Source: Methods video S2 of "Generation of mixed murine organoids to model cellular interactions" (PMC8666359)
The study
A protocol for combining two mouse small-intestine organoid cultures, wild-type cells and Apc-/- Kras G12D/WT Trp53 -/R172H cancer cells, into mixed 3D organoids or flat enteroid monolayers, so that interactions between the two populations can be followed by microscopy or by sorting and molecular analysis. For 3D cultures, clumps of cells are aggregated (a 2:1 wild-type to cancer input is recommended) and grown in drops of basement membrane extract.

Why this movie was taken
It is the example of time-lapse imaging of a mixed 3D organoid, described as control treated (the control treatment is not specified). Wild-type cells carry membrane-bound tdTomato (magenta); cancer cells carry Dendra2 (green). Single panel, 3D reconstruction of confocal z-stacks, started one day after mixing. The printed clock runs from 0 to 48 h; the protocol advises intervals of at most 1 h and z-slices of at most 5 µm, but the exact settings for this movie are not stated. No scale bar is visible in the first and last frames.

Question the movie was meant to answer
How do the wild-type and cancer cell populations in a mixed organoid behave over time?

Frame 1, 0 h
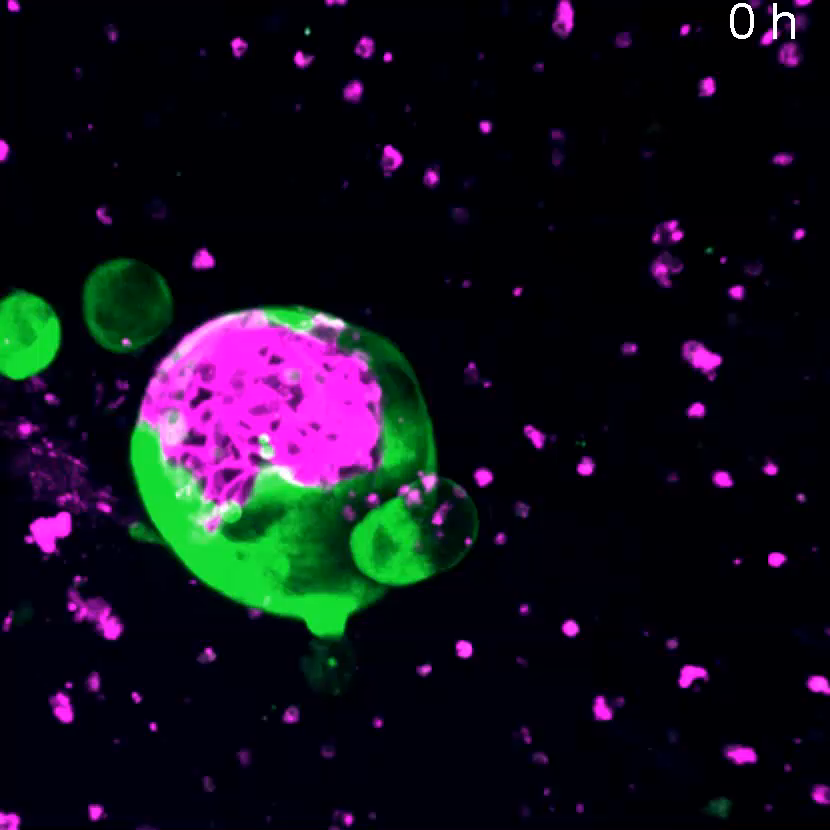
Two epithelial populations share one hollow organoid here, and the experiment asks whether they coexist or one displaces the other. Wild-type intestinal cells, outlined by membrane tdTomato, normally renew from Wnt-dependent stem cells and shed old cells into the lumen. The Dendra2 cancer cells have lost Apc, so their Wnt signalling no longer depends on outside ligand; active Kras and defective p53 favour growth and survival. Such cells typically form round cysts, and in other work they can outcompete wild-type intestinal neighbours.

One day after mixing, the clumps have already joined into a single large, smooth cyst. The wild-type cells hold one coherent patch with a fairly sharp border, while cancer cells form most of the remaining visible wall, so the populations abut rather than intermingle. This probably reflects aggregation of clumps, though sorting is possible. The patch is perforated by dark gaps and frayed into strands at one edge, suggesting stretched or loosening cells, although unlabelled cell interiors could look similar. Cancer cells also form small separate cysts nearby. The scattered tdTomato fragments are probably dead or unincorporated wild-type cells from the mixing step; one frame cannot show whether competition contributes.

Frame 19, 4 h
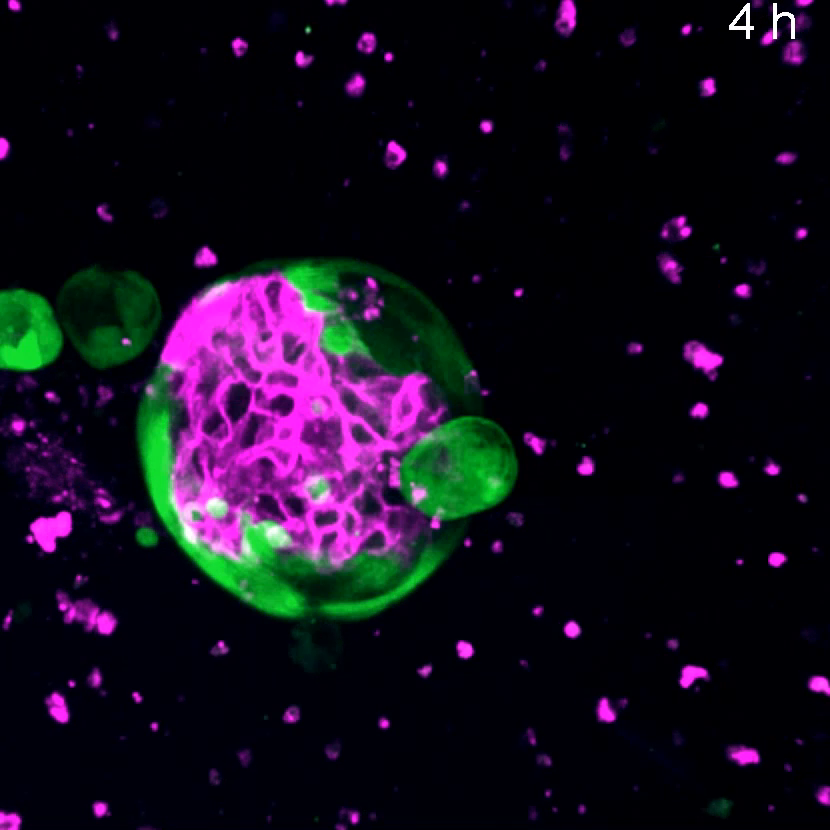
The mixed cyst is inflating, and its wall is being stretched and rearranged. Its diameter grows by roughly 10-15% in 4 h, probably too fast for division alone, so epithelial fluid secretion into the lumen is the likely driver. A neighbouring cancer cyst enlarges too.

The wild-type patch now covers much more of the visible wall, its edge advancing over territory where cancer cells showed before. Its dense tdTomato sheet opens, mostly after 1 h, into a continuous net of cell outlines, as expected if cells flatten and widen; debris stays bright, which argues against bleaching. Many of the earlier "gaps" are therefore probably cell interiors rather than holes.

The patch also shifts while cancer cells appear more broadly at its upper edge, so rotation of the cyst may contribute, and wider coverage need not mean more wild-type cells. The cancer-cell protrusion at the base flattens into the wall. Rounded Dendra2-positive bodies along the border could be extruding cells, but their fate is unclear.

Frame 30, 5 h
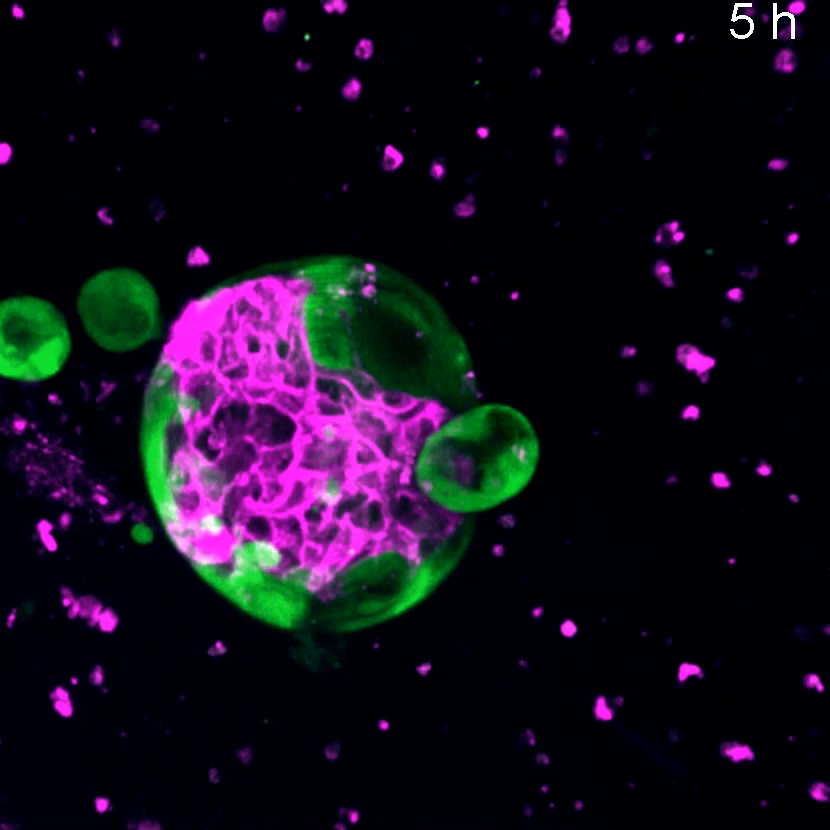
The mixed cyst holds its volume while its wall rearranges. Its overall size barely changes, so the earlier inflation has slowed, perhaps because secretion is now balanced by wall tension or leakage. A neighbouring cancer cyst loses about a fifth of its diameter while becoming rounder and brighter. It has probably partly deflated and its wall thickened, so these cysts need not only expand.

Where the wild-type patch meets cancer cells near the top, the jagged border becomes nearly straight, and the rounded cancer cell there broadens into the wall. Junctional tension or reduced mixing between unlike cells could smooth such a boundary; stretching alone could too. Within the patch, tdTomato outlines reorganise and a larger, dim area opens, probably flattened cells, although a thinning or breach is possible.

The small cancer cyst at the side now shows a clearer lumen and shifts outward, so it remains a distinct cyst, with no sign that it is fusing. Neither population clearly gains ground in this hour.

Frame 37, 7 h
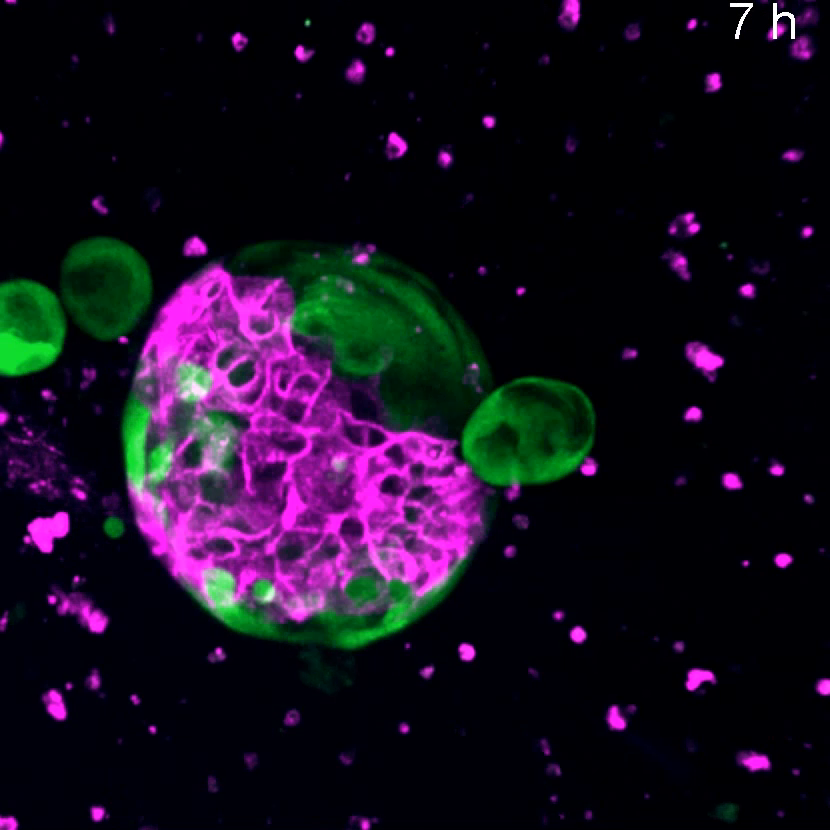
The mixed cyst is inflating again, so the plateau at 5 h was brief. Its diameter grows by about 8% in 2 h, but scattered debris spreads apart by about 3% over the same time, so only some 5% is clearly true growth; the rest may be gel expansion or rendering. The side cyst slides out to the rim, still separate, and an upper neighbour swells too, which fits continuing fluid secretion.

The stretched wild-type patch now reaches nearly to the base and covers about two-thirds of the visible wall. The large dim area there at 5 h has filled with faint tdTomato membrane and new outlines; with renewed inflation, this makes a breach unlikely and favours broad, flattened cells. Smaller, tightly packed cells lie toward the side cyst.

The upper border has lost its straightness and become scalloped, weakening the idea of stable smoothing by junctional tension. Rounded Dendra2-positive bodies now sit singly within the patch's lower and outer margins. They could be isolated cancer cells or cells shed into the lumen and seen through the wall. Wider coverage still does not show that wild-type cells are winning.

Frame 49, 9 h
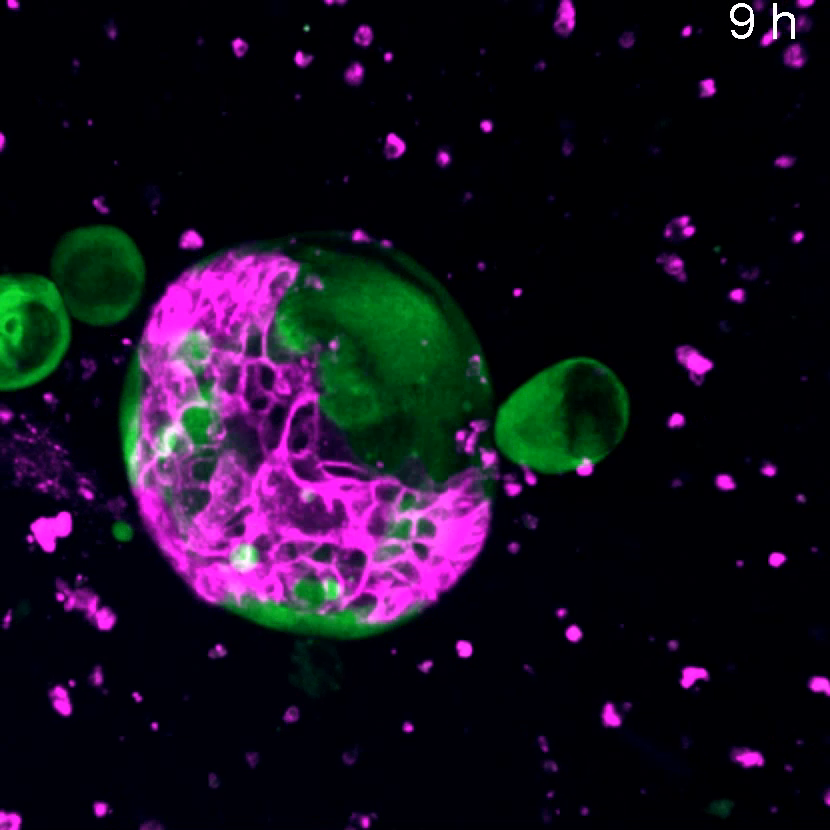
The mixed cyst pauses its inflation while its wall keeps remodelling: its diameter is almost unchanged over 2 h. A left-hand cancer cyst still widens by roughly a fifth, so the cysts change volume independently.

Cancer cells now occupy more of the visible wall, pushing a broad tongue toward the centre and leaving the wild-type patch crescent-shaped. At 8 h this front held a dark, bright-rimmed hollow, which by 9 h has given way to a more continuous Dendra2 sheet, perhaps a transient fold or thin area. Wild-type cells pack densely at both ends of the crescent but remain stretched into long strands between. Local pulling and compression, or cyst rotation, could explain this without cell loss.

Several tdTomato-outlined compartments toward the side cyst now contain Dendra2 signal, suggesting local intermingling, although overlapping layers could look similar. The side cyst slides farther out, barely touching the rim; tdTomato fragments at this contact could be shed wild-type cells or uncovered debris.

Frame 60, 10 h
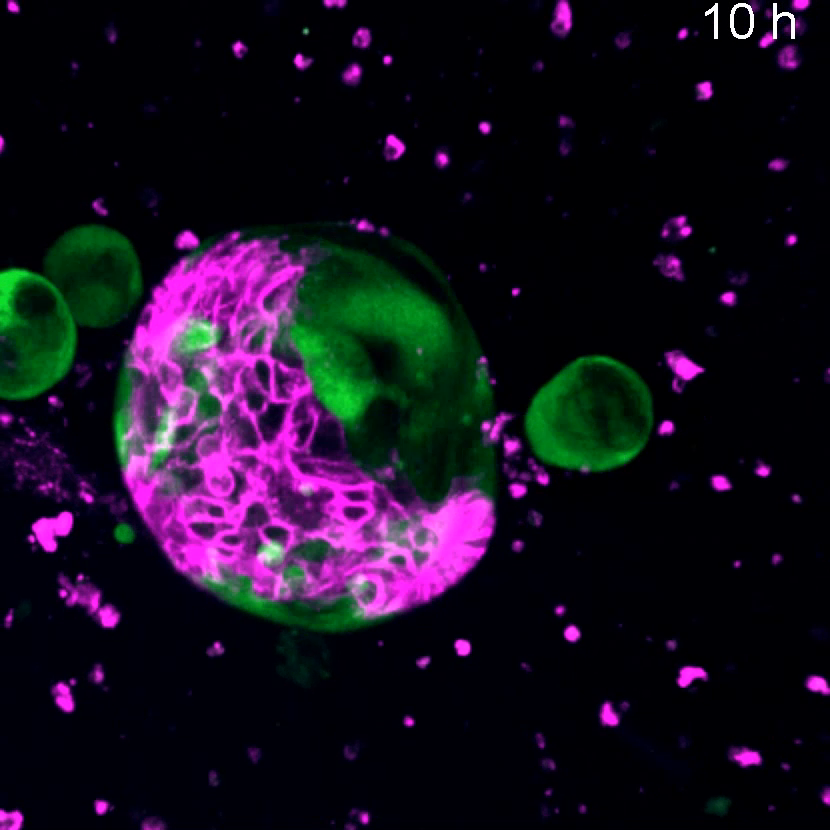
The side cyst has now separated from the mixed cyst. At 9 h it tapered toward the point of contact; by 10 h it is nearly round and a clear gap lies between them. Nearby debris drifts slightly the other way, so the cyst itself moved. The taper suggests a weak adhesion that pulled on it and then let go, letting wall tension round it up, although a change in lumen volume could contribute. tdTomato fragments remain in the gap.

The mixed cyst hardly changes size, so its pause continues. In the wild-type patch, the long central strands give way to a finer net of shorter outlines, as if the stretch were relaxing or cells were exchanging neighbours. At its upper end, the dense sheet opens into aligned, elongated cells.

The cancer tongue becomes a narrower, brighter ridge along the border, with a dark hollow behind it again. The return of this hollow favours repeated folding or thinning over lasting closure. Neither population clearly gains ground.

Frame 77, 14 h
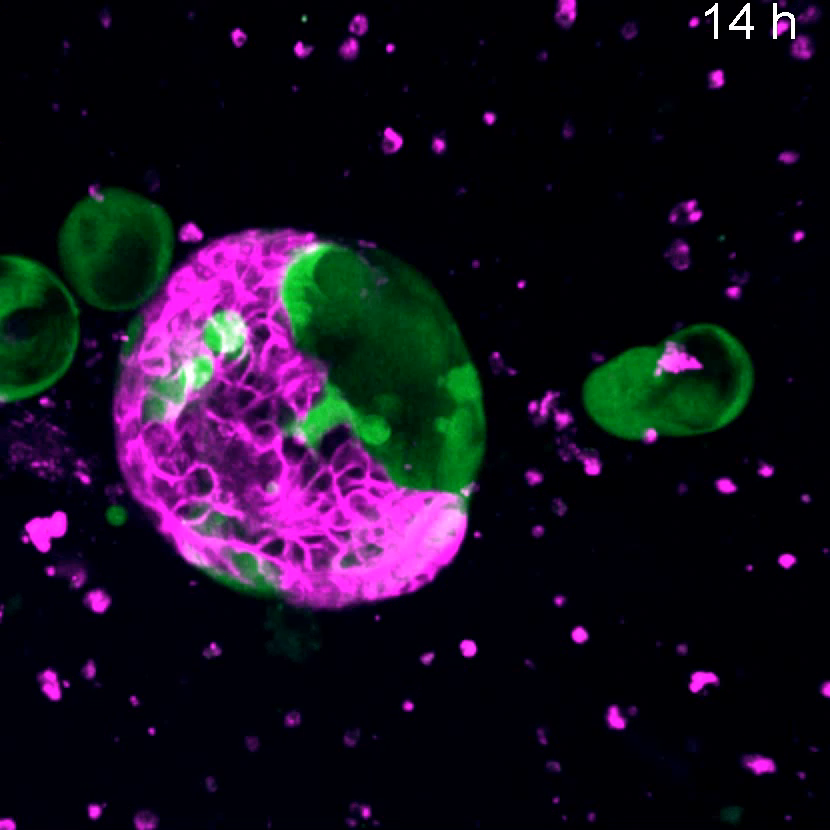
The mixed cyst collapses and then begins to refill. It stays large at 11 h, but by 12 h its diameter has dropped by about 15%, roughly a 40% loss of volume if it is near-spherical, and by 14 h it has regained much of that. Debris and the left-hand cysts do not shrink with it, so this is true deflation. A brief breach that vents luminal fluid and then reseals is the likeliest cause, with secretion driving recovery, though no tear is visible; contraction with leakage is possible.

While slack, the wild-type patch becomes denser and its tdTomato outlines thicker, then the net partly reopens, so much of its apparent spreading reflects wall tension. Cancer cells thin across most of their sector but stay thick at the upper border. Dendra2-positive cells persist within the wild-type patch, supporting local intermingling.

The side cyst moves farther away and becomes two-lobed without touching the mixed cyst. It can therefore change shape alone, weakening my adhesion explanation for its earlier taper.

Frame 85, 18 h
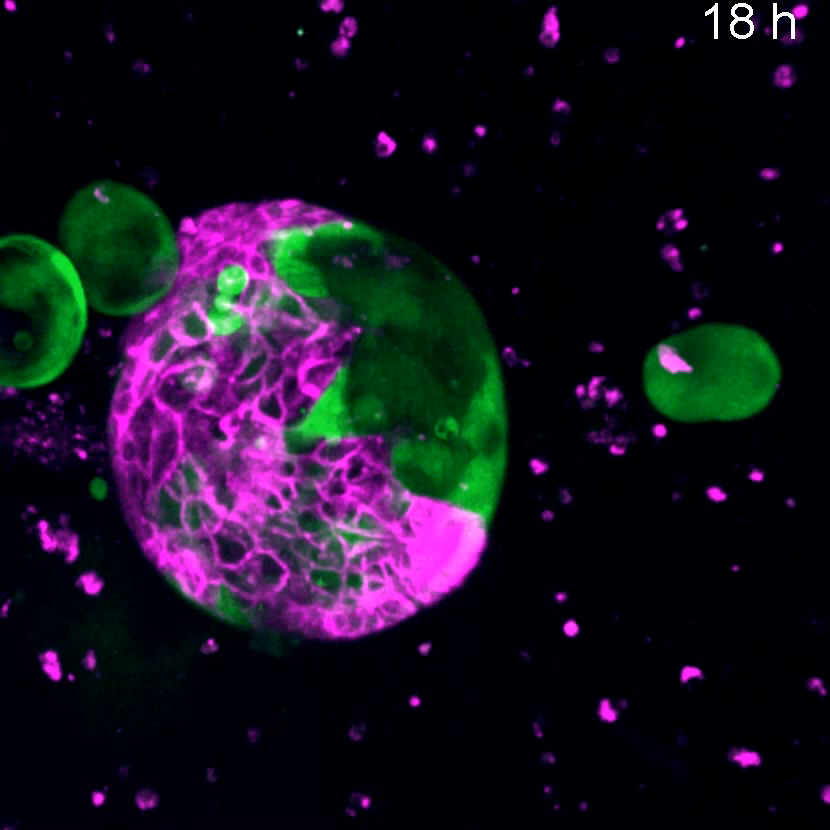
The mixed cyst completes its recovery by refilling, fastest up to 16 h. Its diameter rises by roughly 10% over 4 h, and its rim now meets the upper-left cancer cyst. Continued secretion behind a resealed wall fits, and the net of tdTomato outlines reopens as expected under tension. The lower-right wild-type plaque instead stays dense and becomes sharply bounded. Its cells may be taller or stiffer, perhaps crypt-like, though folding could look similar.

At the border, the dark notch lengthens into a cleft by 16 h, then largely closes by 18 h as a Dendra2 wedge points into the wild-type patch. This suggests local pulling and reattachment rather than steady invasion. More compartments in the lower patch show faint Dendra2; intermingling is possible, but so is cancer epithelium seen through a thinned wall. The upper Dendra2 cells become smaller and rounder, possibly extruding or dividing.

The side cyst loses its two lobes, shrinks by about a fifth in length and its lumen becomes obscure, consistent with deflation independent of the mixed cyst.

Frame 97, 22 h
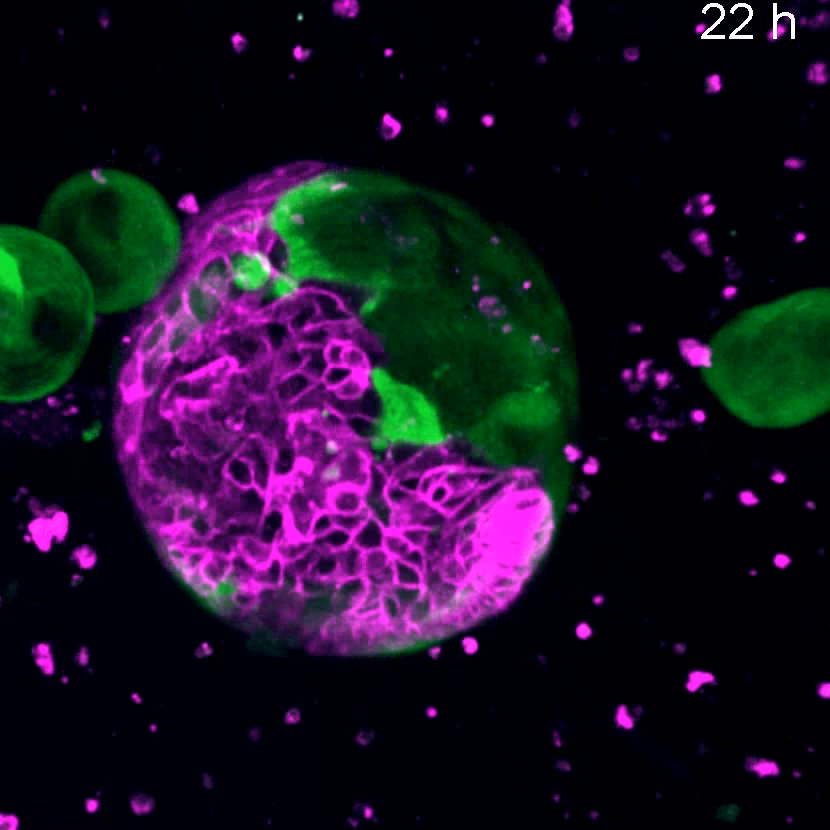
The mixed cyst expands again, past its recovered size, as the neighbouring cysts fill too. Its diameter grows by roughly 10-15%, mostly by 20 h, whereas debris spreads by only a few per cent, so most of the growth is real and fits continued fluid secretion. The shrunken side cyst also refills, so its deflation was reversible. It tapers toward an attached tdTomato fragment as it moves away, which again hints at weak tethering.

The stretched wall thins. The dense wild-type plaque partly unpacks into outlined, elongated cells, making stiffness a weaker explanation. The Dendra2 wedge withdraws from the patch and becomes a compact block, probably drawn back as the wall spreads, rather than invading.

Most compartments in the lower patch lose their faint Dendra2, which favours overlapping layers over the intermingling I inferred earlier. Fewer rounded Dendra2 cells remain near the upper border, but their fate is unclear. Neither population clearly displaces the other.

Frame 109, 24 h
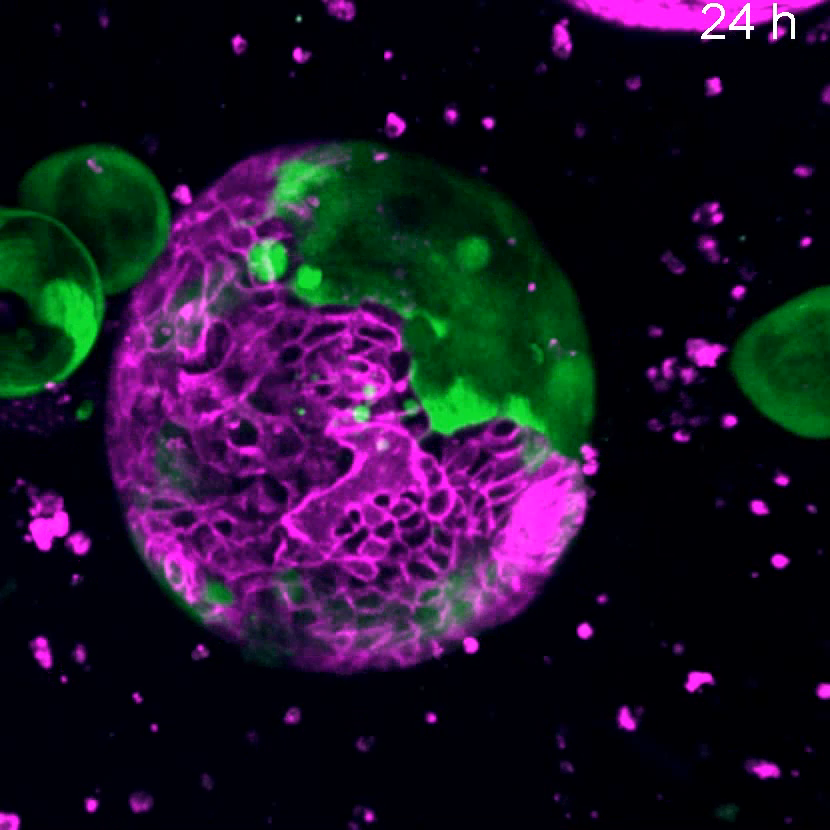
The mixed cyst keeps inflating, and its growth now seems to push on its surroundings. Its diameter rises by about 5-7%, while nearby debris shifts slightly outward and distant debris hardly moves. The side cyst moves farther off and a gap opens beside the tdTomato fragment at its tip, fitting a weak tether that let go.

Within the wild-type patch, a broad tdTomato sheet with a thick, bright rim appears by 23 h, then lengthens and becomes pitted with small dark compartments by 24 h. It is probably one or more very flattened cells seen face-on, or a flap over neighbouring cells; the compartments may be adjacent cell bodies.

The Dendra2 block spreads along the border, flattening rather than invading. Small Dendra2 bodies appear in the patch beside it, possibly extruded cells or fragments. Faint Dendra2 also returns to lower compartments, so its loss at 22 h did not settle whether cells overlap or intermingle.

A large tdTomato-positive structure enters from above, probably a separate wild-type organoid.

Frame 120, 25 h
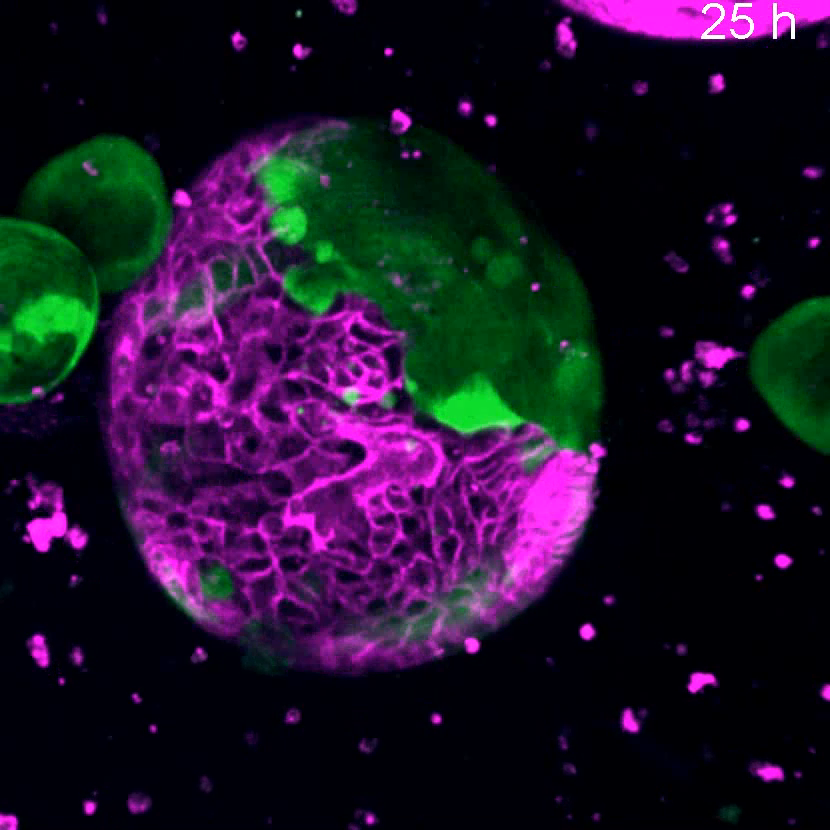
The mixed cyst keeps inflating, but unevenly. It grows by about 5% along its long axis and hardly at all across, bulging mainly on the cancer side, while its wall flattens and slightly dents beside the upper-left cancer cyst. Continued secretion into a wall with a thinner, more yielding Dendra2 sector would explain this; confinement by that neighbour probably adds to it.

The wall responds locally. Near the neighbour, tdTomato strands now form a ladder across faint Dendra2, as if wild-type cells were stretched over cancer epithelium, although the two could lie in different layers. The broad tdTomato sheet narrows into a curled band, and cells toward the dense plaque elongate. This rapid remodelling suits a retracting flap or flattened cells changing shape.

At the border, a Dendra2 lobe bulges into the patch, while the block that had been flattening contracts into a compact wedge. The upper rounded Dendra2 bodies persist and move with the expanding wall, so they are not visibly being shed.

